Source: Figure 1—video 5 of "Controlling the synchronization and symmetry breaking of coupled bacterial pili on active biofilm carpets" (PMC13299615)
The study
The authors grow Pseudomonas biofilms on agar plates, mainly an environmental strain of Pseudomonas nitroreducens, and film their surfaces. They combine this imaging with pili and flagella mutants, physical manipulations and simulations to study how bacteria in these dense communities move together.

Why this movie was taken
It is part of the basic description of the biofilm, comparing bacterial behaviour at different positions in the colony. This one shows the edge, where finger-like extensions form; another movie shows the centre. The strain is not named in the caption; it is probably unmodified P. nitroreducens on nematode growth medium agar. It is a single-panel, label-free light microscopy view. The paper uses oblique or polarized illumination, which is sensitive to surface relief, so the purple, pink and blue tones are optical contrast and not markers. The image size is given as 400 × 400 µm, although the frame is not square. Images in the study were generally taken every 10 s, but the interval for this movie is not stated and no clock is printed.

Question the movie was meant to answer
What do the bacteria, and the outline of the biofilm, do over time in the fingering region at the edge?

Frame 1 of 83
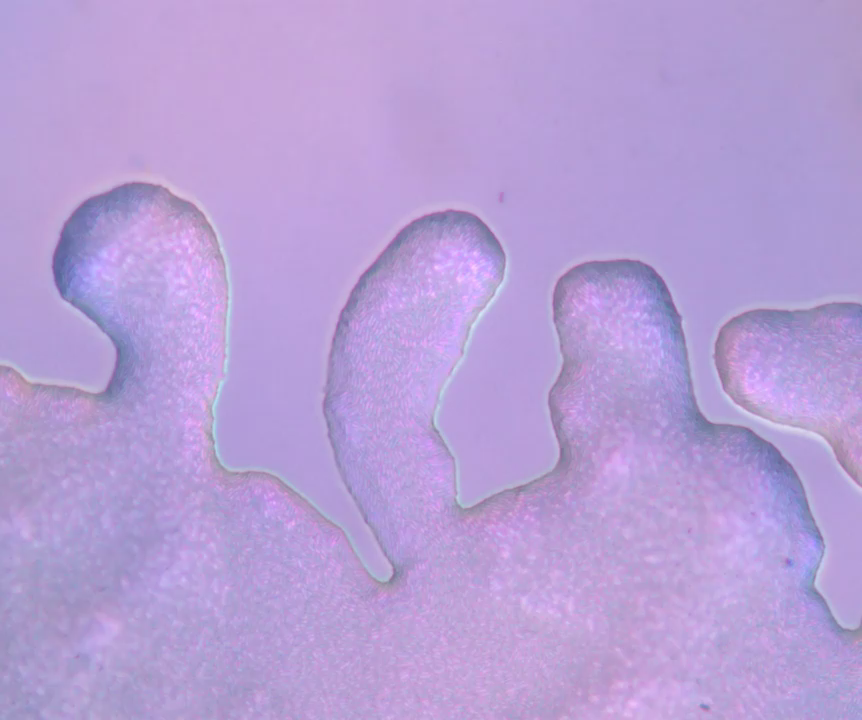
The edge of a Pseudomonas biofilm, probably unmodified P. nitroreducens, is spread over agar as a dense community of rod-shaped cells, and it has already broken up into fingers separated by bare agar. In pseudomonads generally, cells in such a layer divide, pull themselves along with retractable type IV pili, swim with flagella where there is enough liquid, and are held together by secreted matrix and a thin wetting film. Growth and motility push the margin outward, while surface tension and matrix hold it back, so a protrusion can extend if its cells push together more strongly than their neighbours. The movie asks how cell movement inside the layer relates to changes in this outline.

Here several blunt lobes, roughly 50–80 µm wide if the frame spans 400 µm, project from a continuous sheet, each many cells across. One is swollen at the tip and narrowed at its neck, and another is bent, so they have probably not grown straight out. The smooth, sharp margin suggests a cohesive, liquid-bounded community, with no obvious cells scattered ahead. The shaded rims suggest a surface sloping down to the agar. Fine streaks inside the fingers suggest packed, locally aligned rods, but a single frame cannot show whether they are moving.

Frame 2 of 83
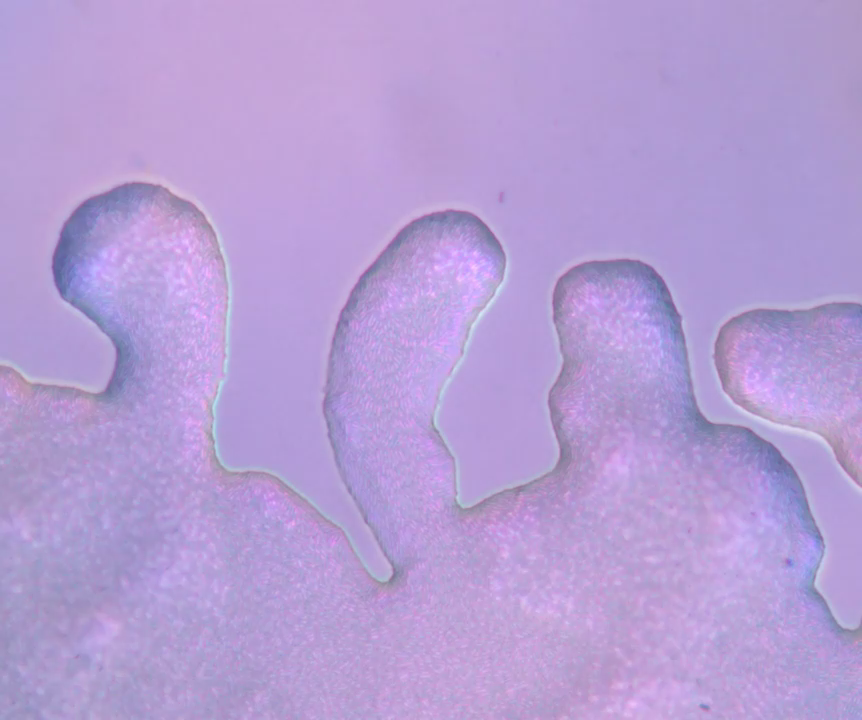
The biofilm's outline holds still over this single interval: the finger tips, the narrow neck, the clefts between fingers and the small side bulges all keep their positions. Any net advance from growth or spreading is therefore too slow to see in one step, and the sharp, continuous margin still confines the cells.

Inside the layer, the fine streaks made by the packed rods differ slightly in places, while broader patches and some small features, such as a ring-like group near the tip of the rightmost finger, persist. The rods may be jostling or sliding past one another locally, but changes this fine could also come from image noise or compression, so two frames cannot establish movement. If the cells are active, their pushes have not yet added up to a visible displacement of the edge. Later frames must show whether the streaks travel coherently, and whether they do so toward the tips.

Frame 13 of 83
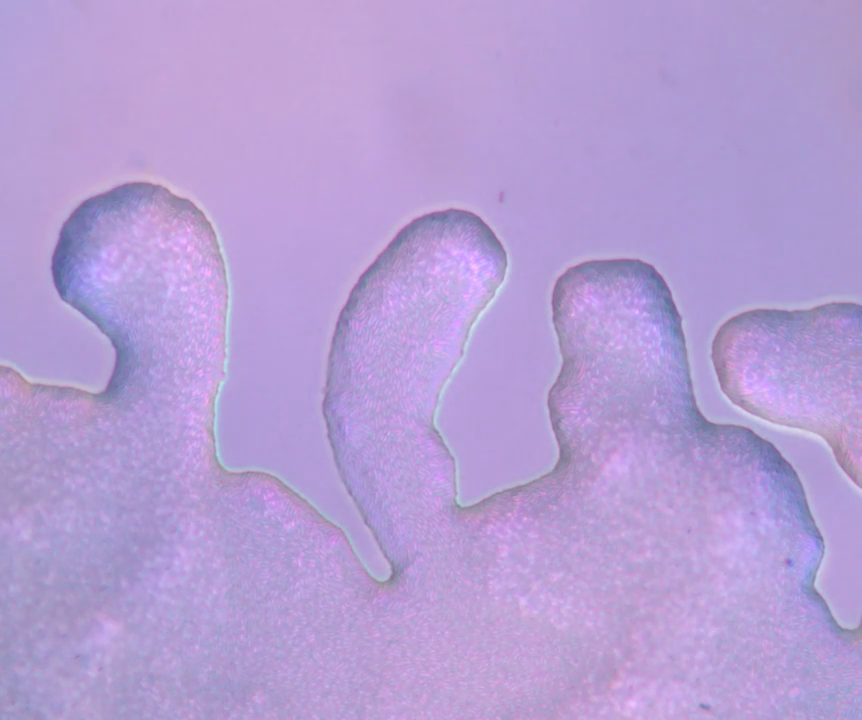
Rods stream into two of the fingers while the biofilm's outline only creeps. Along the middle of the curved finger's stem, and more broadly up the stem of the swollen finger, the rod texture shifts toward the tip by about 2–3 µm over these 11 frames (if the frame spans 400 µm), roughly a cell length. It barely moves along the stem flanks, so a central lane slides past anchored margins, as material does when pushed along a channel whose walls grip it.

The outline yields at several places. The rightmost finger's blunt end advances about 1.3 µm, and the rods behind it move at nearly the same pace. The curved finger's crown, the shoulder of the swollen finger, the closed end of the narrow slit and the cleft corner beside the curved finger gain about 0.5 µm each, near the limit of measurement, while a speck on bare agar stays put. Growth pressure from the sheet, pili or flagella could each drive the stream; this view cannot separate them.

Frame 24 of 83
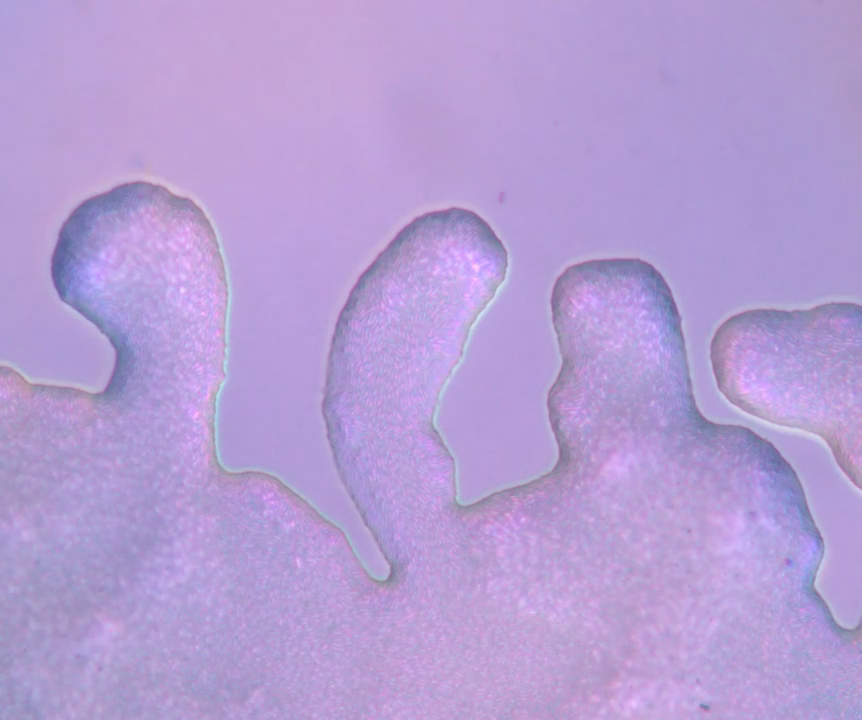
The stream of rods into the curved and swollen fingers continues, now carrying the rod texture about 2.5–3 µm tipward along the stems in 11 frames. It slows as it nears the tips: behind the curved finger's crown the texture moves only about half a micrometre, the same as the margin itself. The lane moves fastest along the stem centre and stops at the flanks, so the wetting film and matrix probably hold the edges while the interior slides between them.

The outline advances by about 0.6 µm at the rightmost tip, the curved finger's crown and the swollen finger's shoulder, and by about 0.5 µm at the closed end of the slit and at the cleft corner beside the curved finger. The biofilm therefore spreads both at tips and by closing the inner ends of two clefts. The rest of the cleft floor and the shoulder beneath the rightmost finger hold still. The gap beside the rightmost finger narrows but stays open. The rods also change neighbours as they travel, since the fine pattern does not stay intact.

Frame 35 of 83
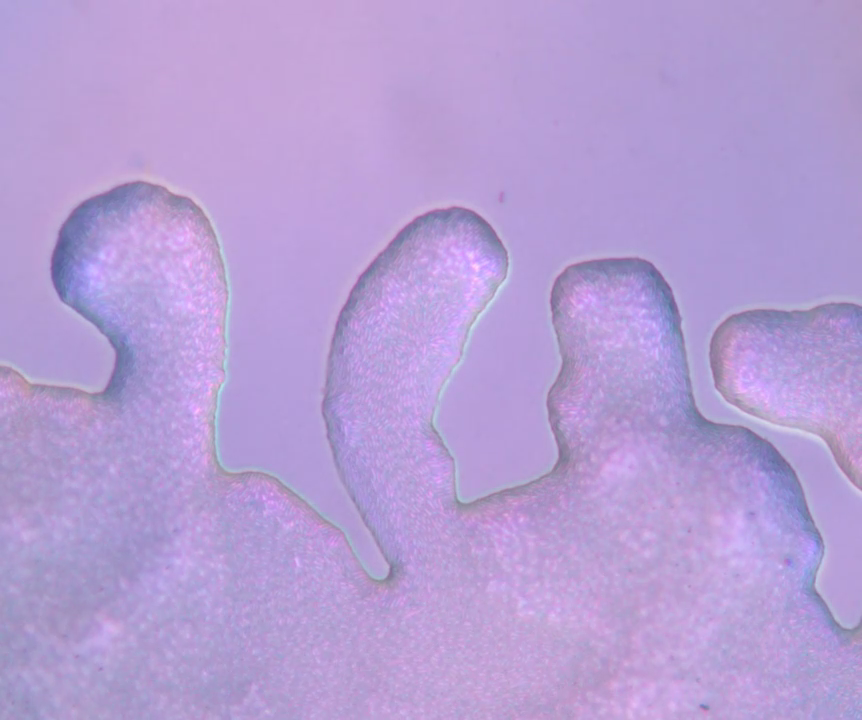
Rods keep flowing up the stems, about 2–2.5 µm in the curved finger and 1.6 µm in the swollen one over these 11 frames, while the biofilm keeps its overall shape. In the sheet behind the square finger the texture moves more slowly, and dark specks near the right-hand bulge stay almost in place, so the fast motion is confined to lanes leading into particular fingers. Specks fixed to the agar or matrix would not report the surface cells, however.

The clearest outline change is at the cleft between the curved and square fingers. Its corner beside the curved finger fills in by about 1 µm, while its other end does not move. The closed end of the narrow slit also advances about 0.7 µm, and the rightmost and curved tips gain about 0.5 µm each. Both filling corners lie beside the base of the curved finger, where the stream turns in from the sheet, so rods pressing past these sharp corners probably help push them outward; surface tension, which rounds off sharp inward corners, could do the same.

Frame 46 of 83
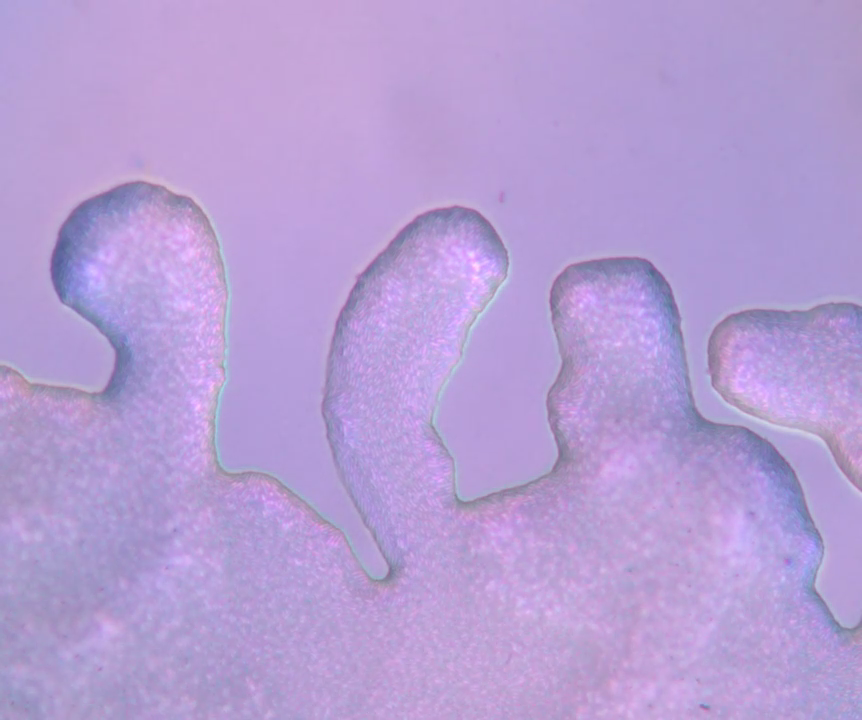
The biofilm margin begins to put out two small bumps while the stream into the curved finger continues, carrying its texture nearly 3 µm tipward in this interval. One bump appears on the outer flank of the curved finger at about frame 40–42, at a slight kink in the margin, and is paler than the rim. The other appears on the rightmost finger's blunt end at about the same time, away from an earlier nub that the advancing margin had already absorbed. Each is about a cell across, so a few rods have probably slipped past the pinned edge where the wetting film gave way.

The rightmost tip gains about 1 µm. The cleft corner beside the curved finger and the closed end of the slit each advance another 0.5 µm, so filling from these two corners is gradual and continuing, while the rest of the cleft floor stays still. The sheet's mottled patches begin to soften, which could be a thickening layer or slight focus drift, while the dark specks hold position.

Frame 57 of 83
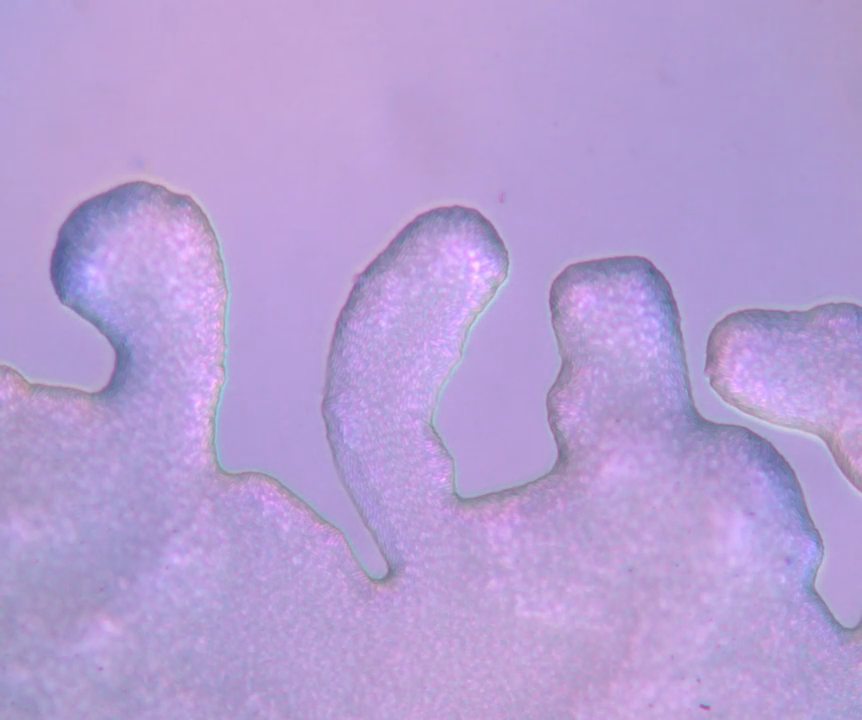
The flow of rods into the curved finger is at its fastest here: the texture along its stem moves nearly 4 µm tipward in 11 frames, about twice the pace in the swollen finger. The edge still advances far more slowly than this lane, because a narrow, fast stream is feeding a much longer margin that yields only a little everywhere.

The bump on the curved finger's outer flank does more than persist. It grows steadily into a pale, shallow lobe, so rods are probably spreading past the rim there as a thinner layer. The nub on the rightmost finger stands out most clearly around now and narrows the gap to the square finger to about 7 µm beside it. The rightmost tip itself gains about 0.6 µm, and the cleft corner beside the curved finger makes one of its larger steps, about 1.4 µm.

The square finger, by contrast, receives no comparable stream; its interior only creeps with its own crown. Whether growth behind the fingers or motility drives these flows remains unresolved.

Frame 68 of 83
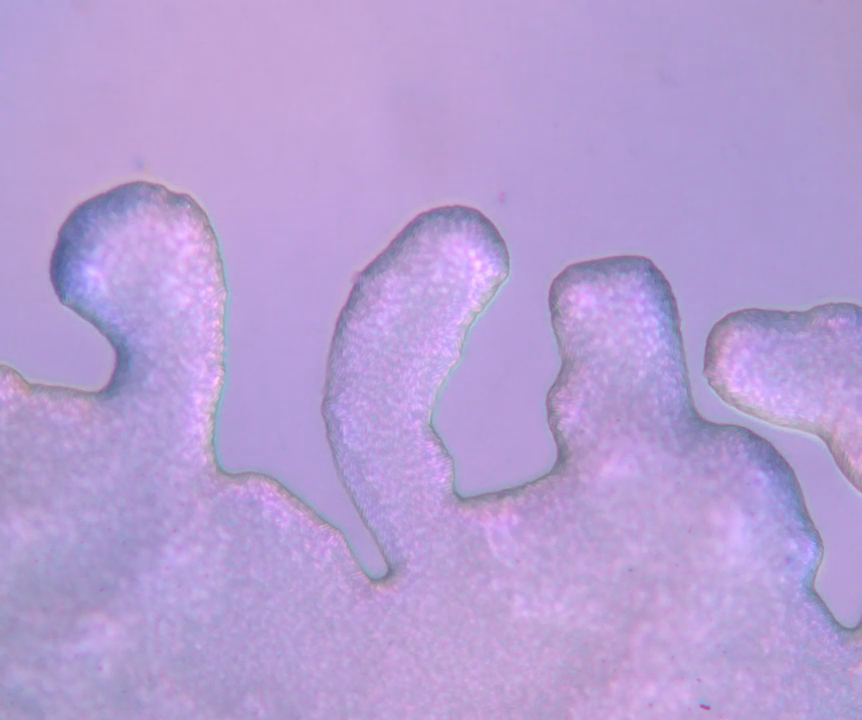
The biofilm goes on moving rods up the curved stem, about 3 µm in this interval, and up the swollen stem at about half that rate, while the outline gains well under 1 µm at any point. The rightmost tip and the facing side of the curved finger's tip each advance about 0.6–0.8 µm. On the rightmost finger the notch along the upper edge stays put while the rods behind the tip move with it, so the contents slide outward between pinned flanks. The square finger's facing flank draws back very slightly rather than advancing, so it does not help close the gap.

If frames were 10 s apart, the rightmost tip would be moving at roughly 0.4 µm per minute and the curved stem at about 1.7 µm per minute. Growth could supply even the faster figure if the division of many cells in the sheet is funnelled into one narrow finger, so speed alone does not prove directed motility. The pale lobe on the curved finger keeps enlarging and the nub on the rightmost finger persists. Grain softens across the sheet and the agar speck fades with it, so that change is mainly focus.

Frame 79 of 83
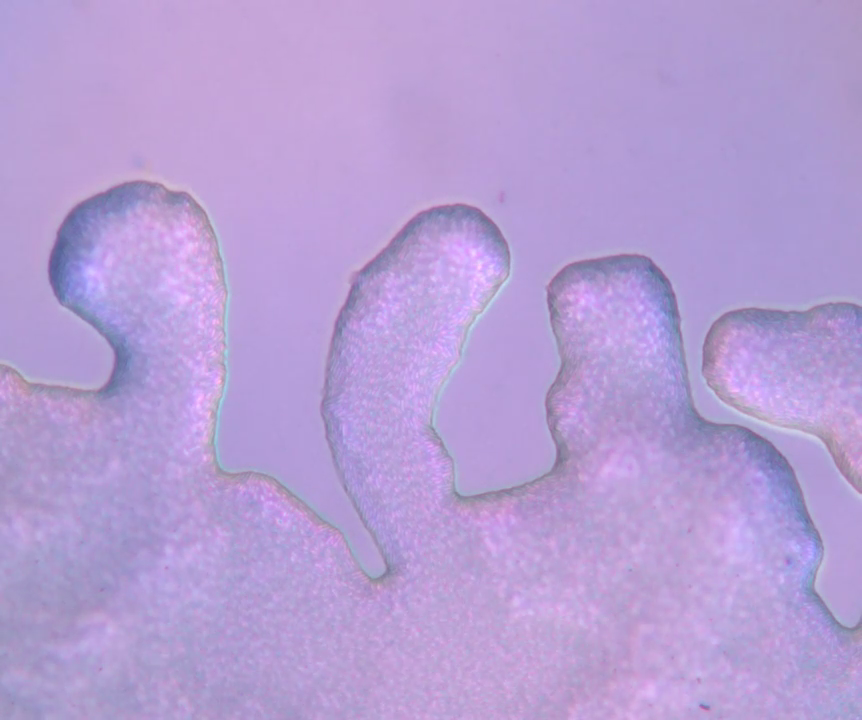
The biofilm keeps spreading at several places at once, with rods still flowing into the curved finger at about 2.3 µm over this interval and more weakly into the swollen one. The rightmost tip gains about 1 µm, and the crown of the curved finger, the outer corner of the square finger and the closed end of the slit appear to gain nearly as much. Focus sharpens again during these frames and shifts even still margins by a few tenths of a micrometre, so part of these gains is optical, although all continue earlier trends.

Small irregularities have different fates. The nub on the rightmost finger flattens as the advancing margin around it catches up, which surface tension in the wetting film would favour. The pale lobe on the curved finger's outer flank keeps growing, and a new cell-sized spur appears on the outer corner of the square finger at about frame 75. Probably a few rods keep pushing out wherever the rim gives way, and only some of these breaches enlarge. The gap between the rightmost and square fingers remains open.

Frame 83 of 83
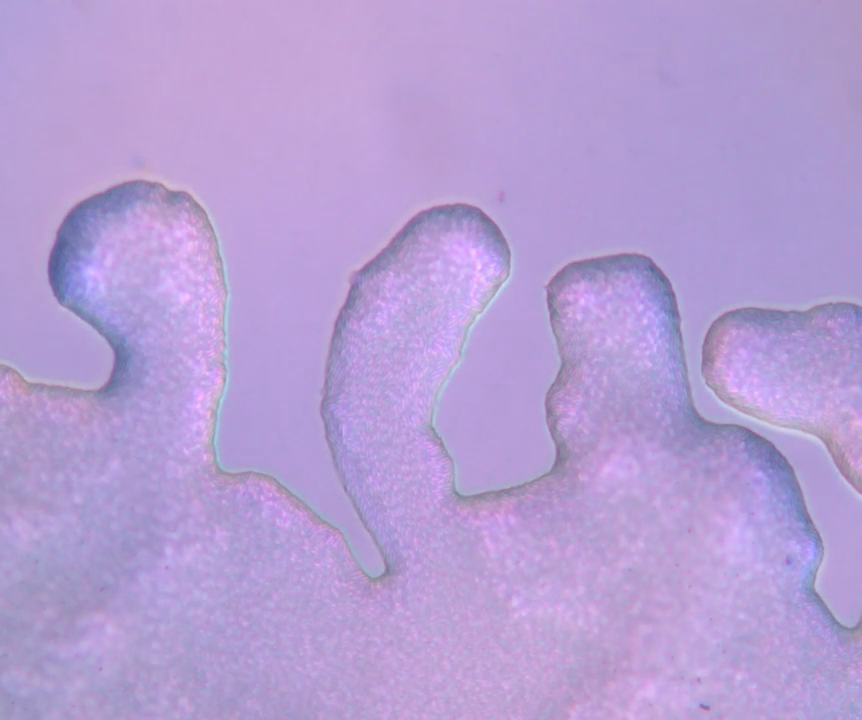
The biofilm ends the movie with rods still flowing up the curved finger's stem, nearly a micrometre in these last four frames, while the outline moves at most about 0.3 µm, as expected for so short a step at the earlier pace. The gap between the rightmost and square fingers is still open, and the lobe on the curved finger and the spur on the square finger both remain.

Over the whole movie the edge behaves as a slowly yielding boundary around moving contents. The rod texture travels about 20 µm along the middle of the curved stem and about 13 µm along the swollen stem, while fingertips advance 2–6 µm and stem flanks hardly move. In the curved finger the area carried in by the stream is about equal to the area the finger gains, roughly 300 µm² each, so inflow from the sheet can account for its spreading without much local growth, if the layer keeps a similar thickness. The fingers formed before filming, and whether growth pressure, pili or flagella drive the inflow remains open.

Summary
The biofilm edge behaves as a dense, cohesive layer whose contents flow while its outline yields slowly. Rods stream from the sheet into the curved and swollen fingers along the middle of their stems, about 20 µm and 13 µm over the movie (if the frame spans 400 µm), while the stem flanks stay nearly still. The fingers existed before filming, and none splits or fuses here.

The outline advances gradually at many places. The rightmost tip gains about 6 µm, the curved finger's crown and the square finger's outer corner about 3 µm, the swollen finger about 2 µm, the closed end of the narrow slit about 4 µm, and the cleft corner beside the curved finger about 5 µm. A speck on bare agar stays fixed. Other stretches hold still or draw back by about 1 µm. If frames were 10 s apart, the movie lasts about 14 minutes, the rightmost tip moves at about 0.4 µm/min and the curved stem stream at about 1.5 µm/min.

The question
The movie answers most of it. The rods do not merely shuffle: in two fingers they flow tipward in every part of the movie, fastest in a central lane and slowing near the tip to the margin's own speed. The rightmost finger's rods move outward with its tip, while the square finger and the sheet behind it show much weaker motion. The rods also change neighbours as they travel. The outline keeps its fingers and creeps outward unevenly, at tips and at two cleft ends.

The flow and the creep fit together. The area carried into the curved finger, about 300 µm², roughly matches the area it gains, so inflow can account for its spreading if thickness stays similar. The view shows the surface and gives no thickness, and focus drifts until about frame 69 before recovering, so changes in grain and relief are weak evidence. The movie does not show how fingers begin, or whether growth pressure, pili or flagella drive the stream.

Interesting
1. The stream has the profile of material pushed along a channel with gripping walls. Growth in the sheet, funnelled into a narrow finger, or motility biased toward the tip could each produce it. Pseudomonads can pull themselves over surfaces by retracting type IV pili (PMC13234629), but nothing here reports pili. Comparing stream speed in pili and flagella mutants, and after blocking division, would separate these. I am confident of the flow and unsure of its cause.

2. The edge differs from the centre. In the study's centre movie the rods stay within about 0.3 µm over 48 frames while a broad brightness band moves across them; here rods are carried along and no comparable band crosses the sheet. The frame interval of neither movie is stated, so speeds cannot be compared. Filming both regions of one colony on the same clock would show whether flow and waves exclude each other.

3. Small breaches of the rim have different fates. A bump on the curved finger's outer flank appears at about frame 40–42 and grows into a pale lobe; nubs on the rightmost tip are absorbed by the advancing margin; a spur appears on the square finger near frame 75. In Bacillus subtilis swarms, water surface tension restrains the colony, and streams of cells leave as tendrils where that barrier is breached (PMC4616241). Something similar may start branches here, but that is a guess. Longer filming with sparse fluorescent cells and changed agar wetness would test it.

4. The rightmost tip narrows its gap to the square finger from about 12–14 µm to 6–10 µm, depending on where it is measured, even though the square finger's flank draws back slightly. Whether they would fuse or stall cannot be decided here; longer filming would show it.

